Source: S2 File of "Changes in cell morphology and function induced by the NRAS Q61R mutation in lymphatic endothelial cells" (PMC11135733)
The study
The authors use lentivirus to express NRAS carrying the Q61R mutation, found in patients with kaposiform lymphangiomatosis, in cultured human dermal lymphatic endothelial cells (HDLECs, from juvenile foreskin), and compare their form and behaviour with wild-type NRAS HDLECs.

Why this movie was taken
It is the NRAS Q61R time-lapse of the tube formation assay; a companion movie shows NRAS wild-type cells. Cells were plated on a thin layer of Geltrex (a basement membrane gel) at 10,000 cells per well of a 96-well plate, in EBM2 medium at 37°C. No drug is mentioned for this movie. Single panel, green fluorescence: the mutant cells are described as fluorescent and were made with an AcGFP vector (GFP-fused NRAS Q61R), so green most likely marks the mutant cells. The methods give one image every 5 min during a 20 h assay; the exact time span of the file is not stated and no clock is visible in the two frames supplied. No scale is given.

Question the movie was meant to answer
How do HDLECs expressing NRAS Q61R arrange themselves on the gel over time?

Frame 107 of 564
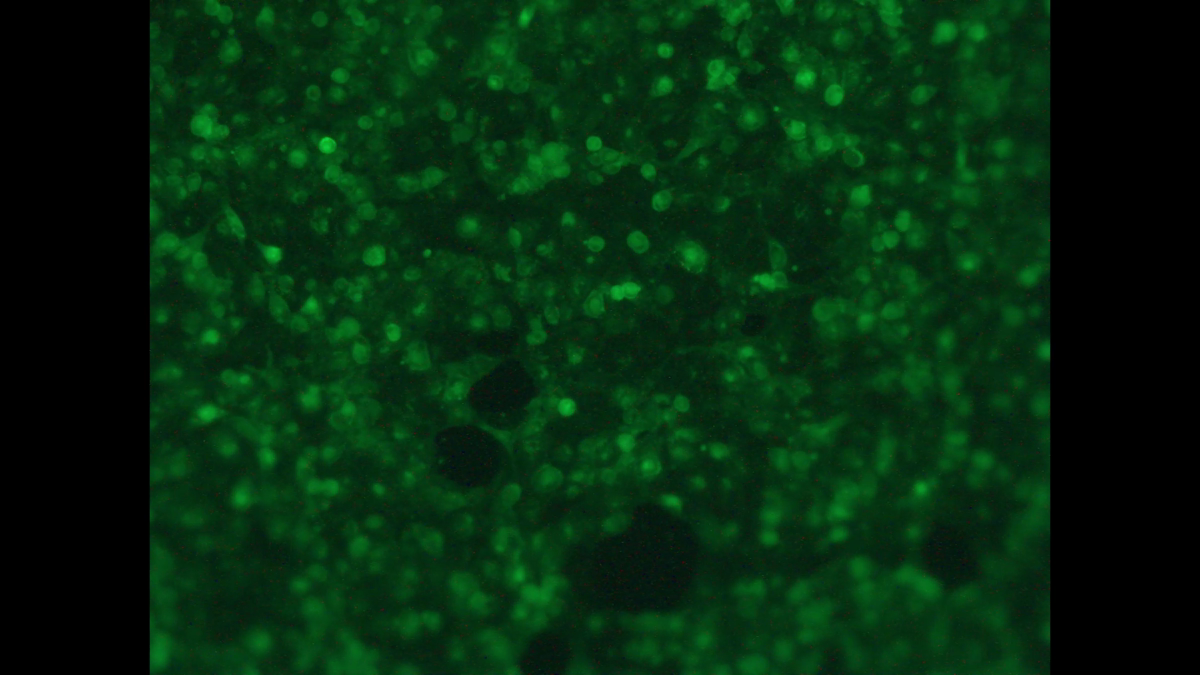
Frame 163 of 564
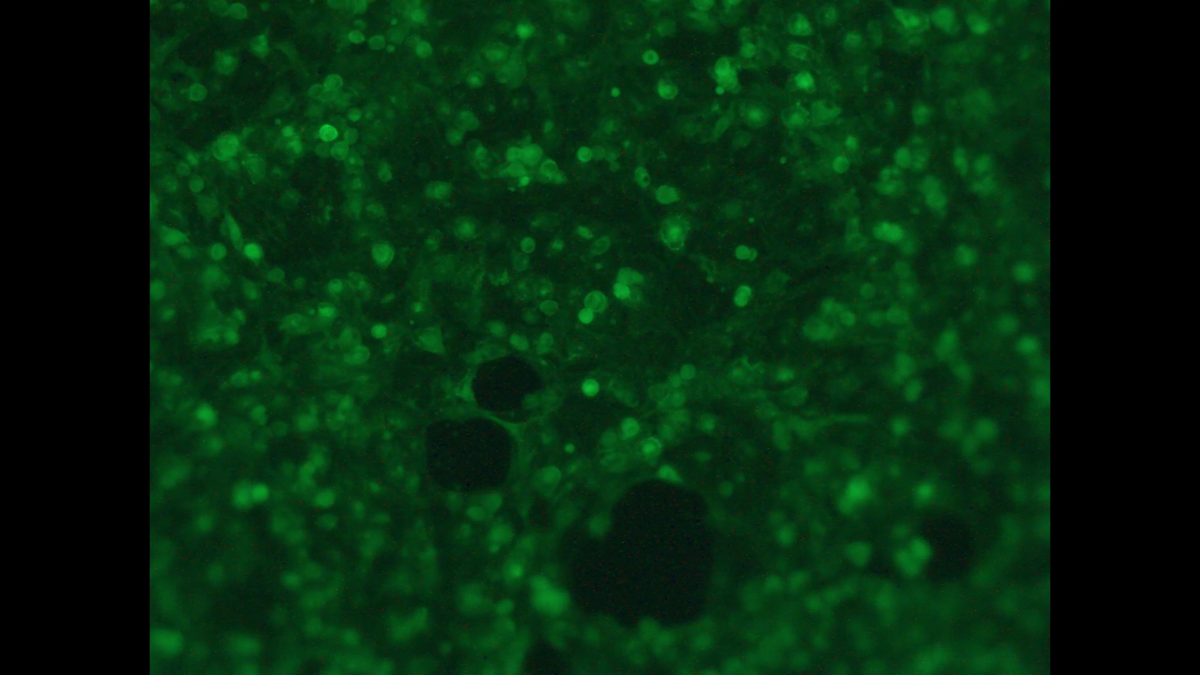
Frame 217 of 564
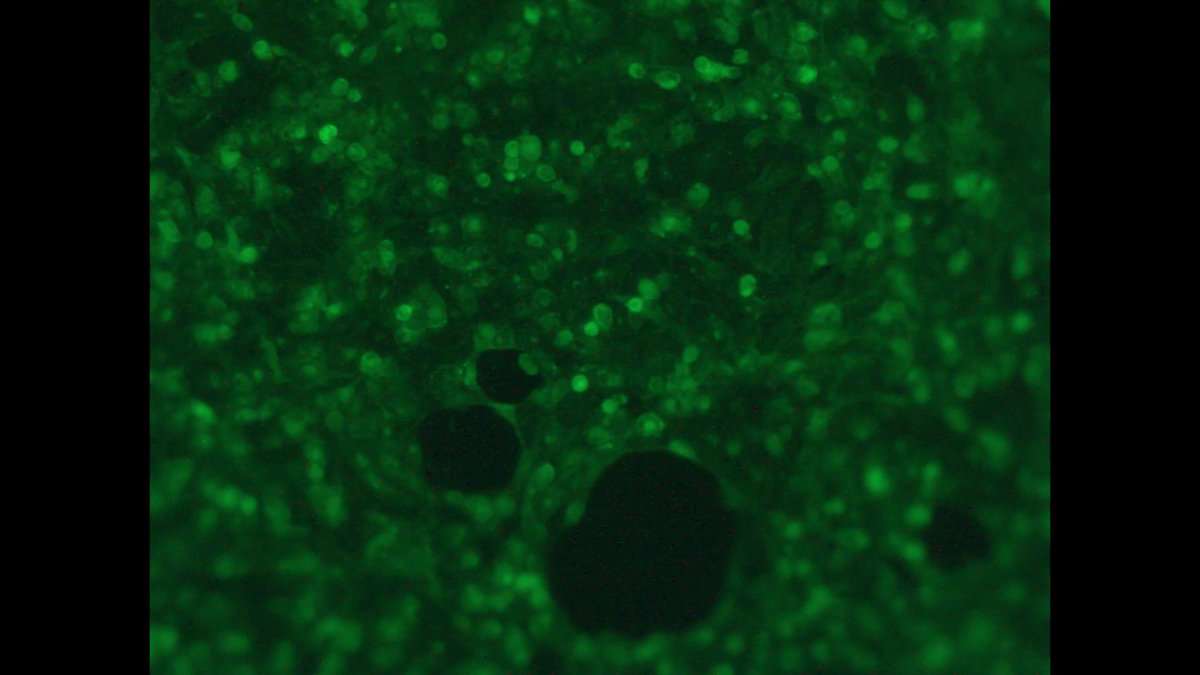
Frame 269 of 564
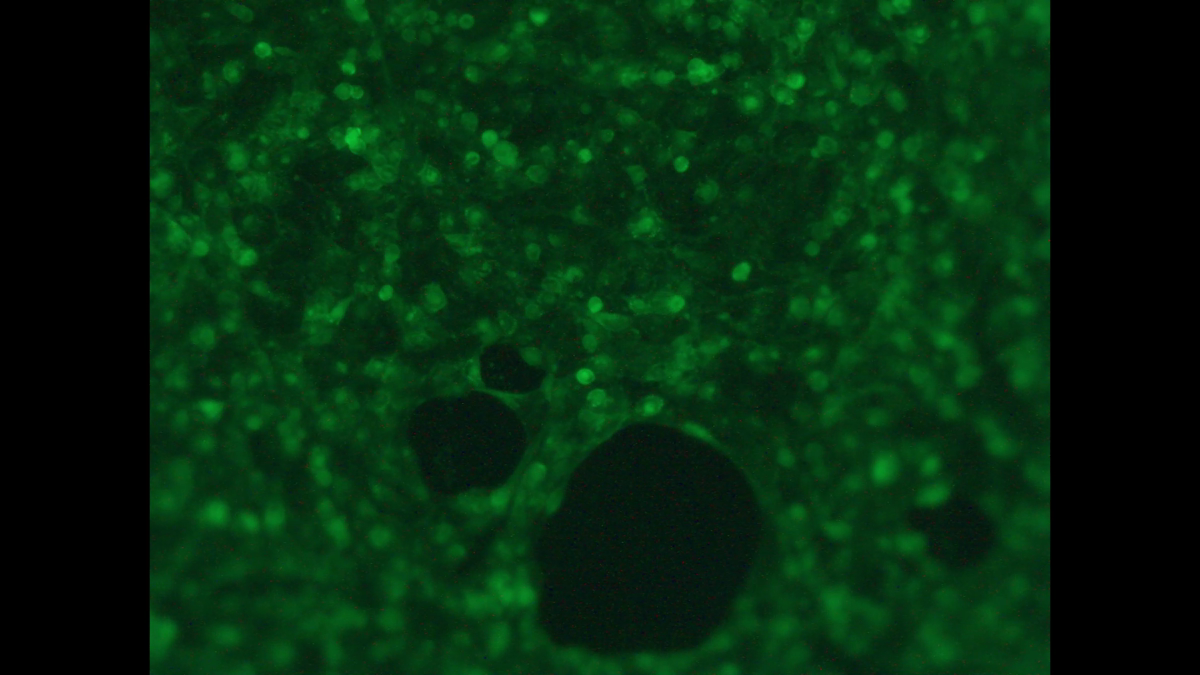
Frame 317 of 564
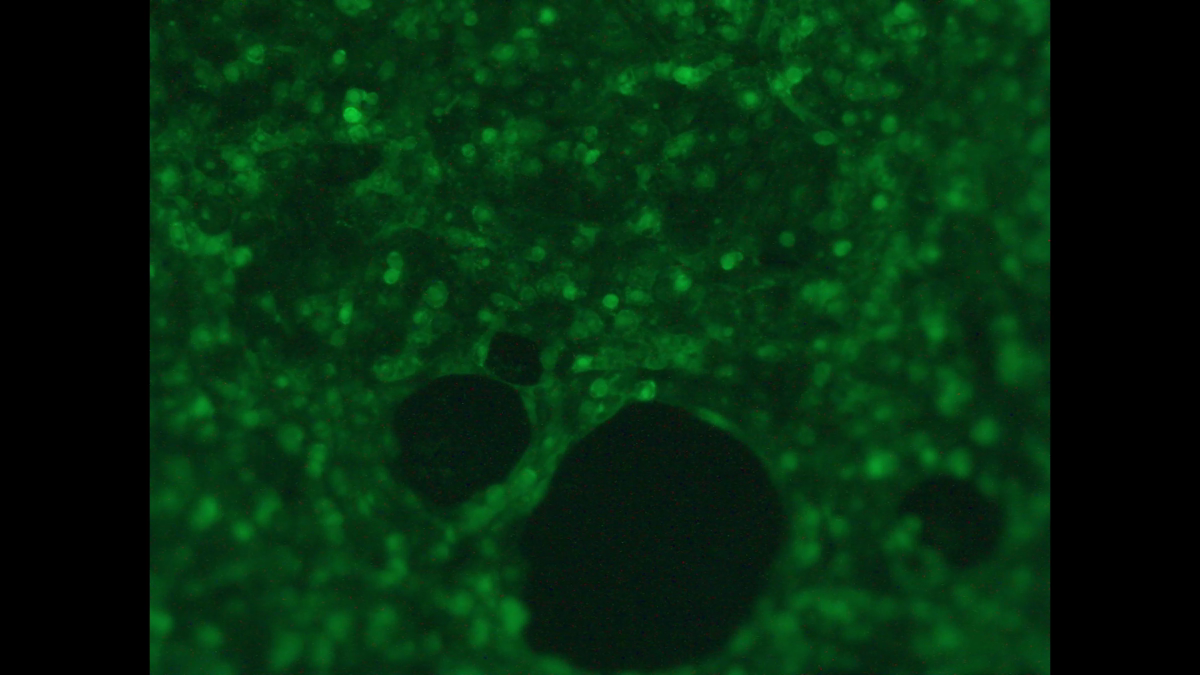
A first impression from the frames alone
The largest hole widens at a nearly constant rate while its area grows many-fold. Rough widths read from the contact sheets roughly triple between frames 163 and 563, and each roughly 50-frame step adds a similar amount. The percentage area gains in the notes fall from about 60-70% to about 20% per step, as a steady edge speed would predict. A film whose whole bulk relaxes freely would open faster and faster. A steady edge speed suggests the advance is limited at the rim, for example by how fast rim cells let go of the gel, or by rim tension balanced against friction. The edge also does not slow as the cord beside it becomes taut. The mechanism is inferred; only the near-linear widening is visible.

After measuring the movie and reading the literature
Cell-sheet hole widens steadily, then slows
One hole in a crowded sheet of mutant lymphatic cells on gel widens almost in a straight line for hours, but its edge first speeds up and later slows, mostly where the sheet between it and other holes has become thin.

What the claim needs and cannot get here: beads in the gel, force or drug tests, and a wild-type movie at matched density. The cause is therefore untested, and everything below comes from one hole in one movie.

Lymphatic endothelial cells carrying NRAS Q61R, crowded on thin Geltrex, form a sheet in which round holes open. The first reader proposed that the largest widens at a constant rate and that rim release sets the pace.

The widening is real and close to linear over frames 163-563: 136 to 398 px, R2 0.992, exponential growth clearly worse. Thresholds, drift and edge profile do not create it. The file holds 188 real pictures, each shown three times. But the rate is not constant: width speed is 1.37 px per picture before frame 163, 2.41 in 217-364, 1.89 in 364-466 and 1.33 in 466-562, with separate bootstrap ranges. The hole leaves the field at the bottom after frame 325, so its late area is no evidence.

The statement that the edge beside the cord does not slow is wrong: a ray towards the cord falls from 1.8 to 0.4. Of nine rays across the upper half, seven slow and two do not. More generally, the edge is slower where the sheet to the next hole is thin, in 3 of 4 time windows and not in the first. Edges facing wide sheet keep 1.25, 1.19 and 1.23, then drop to 0.99. That steadiness favours the first reader in part, and the final drop shows that thinning is not the whole cause.

Rim release is not supported as the mechanism. Cells move outward over a broad zone: 1.2 at the edge, 0.5 at 100-150 px, near 0.1 beyond 200 px. None of three other holes keeps one speed. I favour, at about 55%, contraction of a whole sheet against distributed resistance, with holes competing for the sheet between them. Contraction, resistance and competition are inferred. Gel deformation stays possible, as Matrigel is pulled under endothelial cells; a nearly still floor speckle in another hole argues only weakly against it.

The wild-type movie is transmitted light, sparser and a network from the start, and a reviewer raised the density mismatch. Nothing here can be assigned to the mutation.

The paper shows the holes in Fig 2A and calls the pattern sheet-like, without kinetics in what I read. The nearest opened paper, PMC6327038, shows force-driven rearrangement on Matrigel. What remains new is one hole's speed history: a modest case of a known kind.

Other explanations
1. Rim-limited steady release, about 15%. For: edges facing wide sheet are near-steady up to frame 466 and total width near-linear. Against: width speed changes about 1.8-fold, holes differ, cells move well beyond the rim. Steadiness cannot identify a rim limit, since distributed friction gives it too (inference).
2. The gel opens and carries the cells, about 20%. For: Matrigel is pulled and permanently recruited under endothelial cells (PMC6327038); a wide displacement field would fit. Against, weakly: a floor speckle in the left hole, not the hole in question, shifts under 2.5 px and changes about 2-4% over frames 487-553; earlier matches fail (r under 0.6) and its plane is unknown. Needed test: beads.
3. Bulk relaxation opening ever faster, under 5% over 163-563; early acceleration up to about frame 270 is real.
4. Focus, threshold, drift or bleaching artefact, under 5%.
5. Plating density or crowding, not NRAS Q61R, as the reason for sheet and holes: open. Rough object counts 704 (mutant) v 407 (wild type), by different unvalidated detectors; the authors blame cell size.

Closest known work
Nearest opened: PMC6327038 (passages). Same: endothelial cells on Matrigel rearrange by force while pulling and permanently recruiting gel, with monolayer-to-network change. Differs: no hole-edge kinetics in the passages read, no NRAS mutant. Left as new: only the speed history of one hole and its relation to sheet width.
PMC13469578 (passages): model of spontaneous holes in monolayers; friction and activity set nucleation and lifetime; calls for measuring hole growth. Differs: simulation, transient holes.
PMC11908352 (passages): radial velocity peaks near the edge in spreading epithelial spheroids. Differs: spreading, not hole opening.
PMC13458280 (searched passages): NRAS Q61R endothelial cells with a RAS inhibitor; no hole kinetics in the passages shown.
PMC8786814 (not opened; abstract): traction versus contractility theory.
Dewetting of cell monolayers (Douezan and Brochard-Wyart) and holes in epithelia on soft gels are leads from memory, not found in the searches.

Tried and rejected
Area and equivalent radius: clipped after frame 325. Threshold 26 fragments the hole. First multi-hole script returned nothing, rerun as a check. First speckle tracker followed the rim, redone in a check. Phase-correlation patches were noisy, replaced by block matching with positive control. Wild-type mesh segmentation usable only from about frame 370. No power-law fit was run. One last search was refused. The gap test was null in frames 163-268. Fixed-centre rays can confuse sideways with outward motion; normal edge speed gives the same slowing in 5 of 5 45-degree sectors with full cover other than 180-225, which dips and partly recovers (0.96, 0.78, 0.47, 0.66).

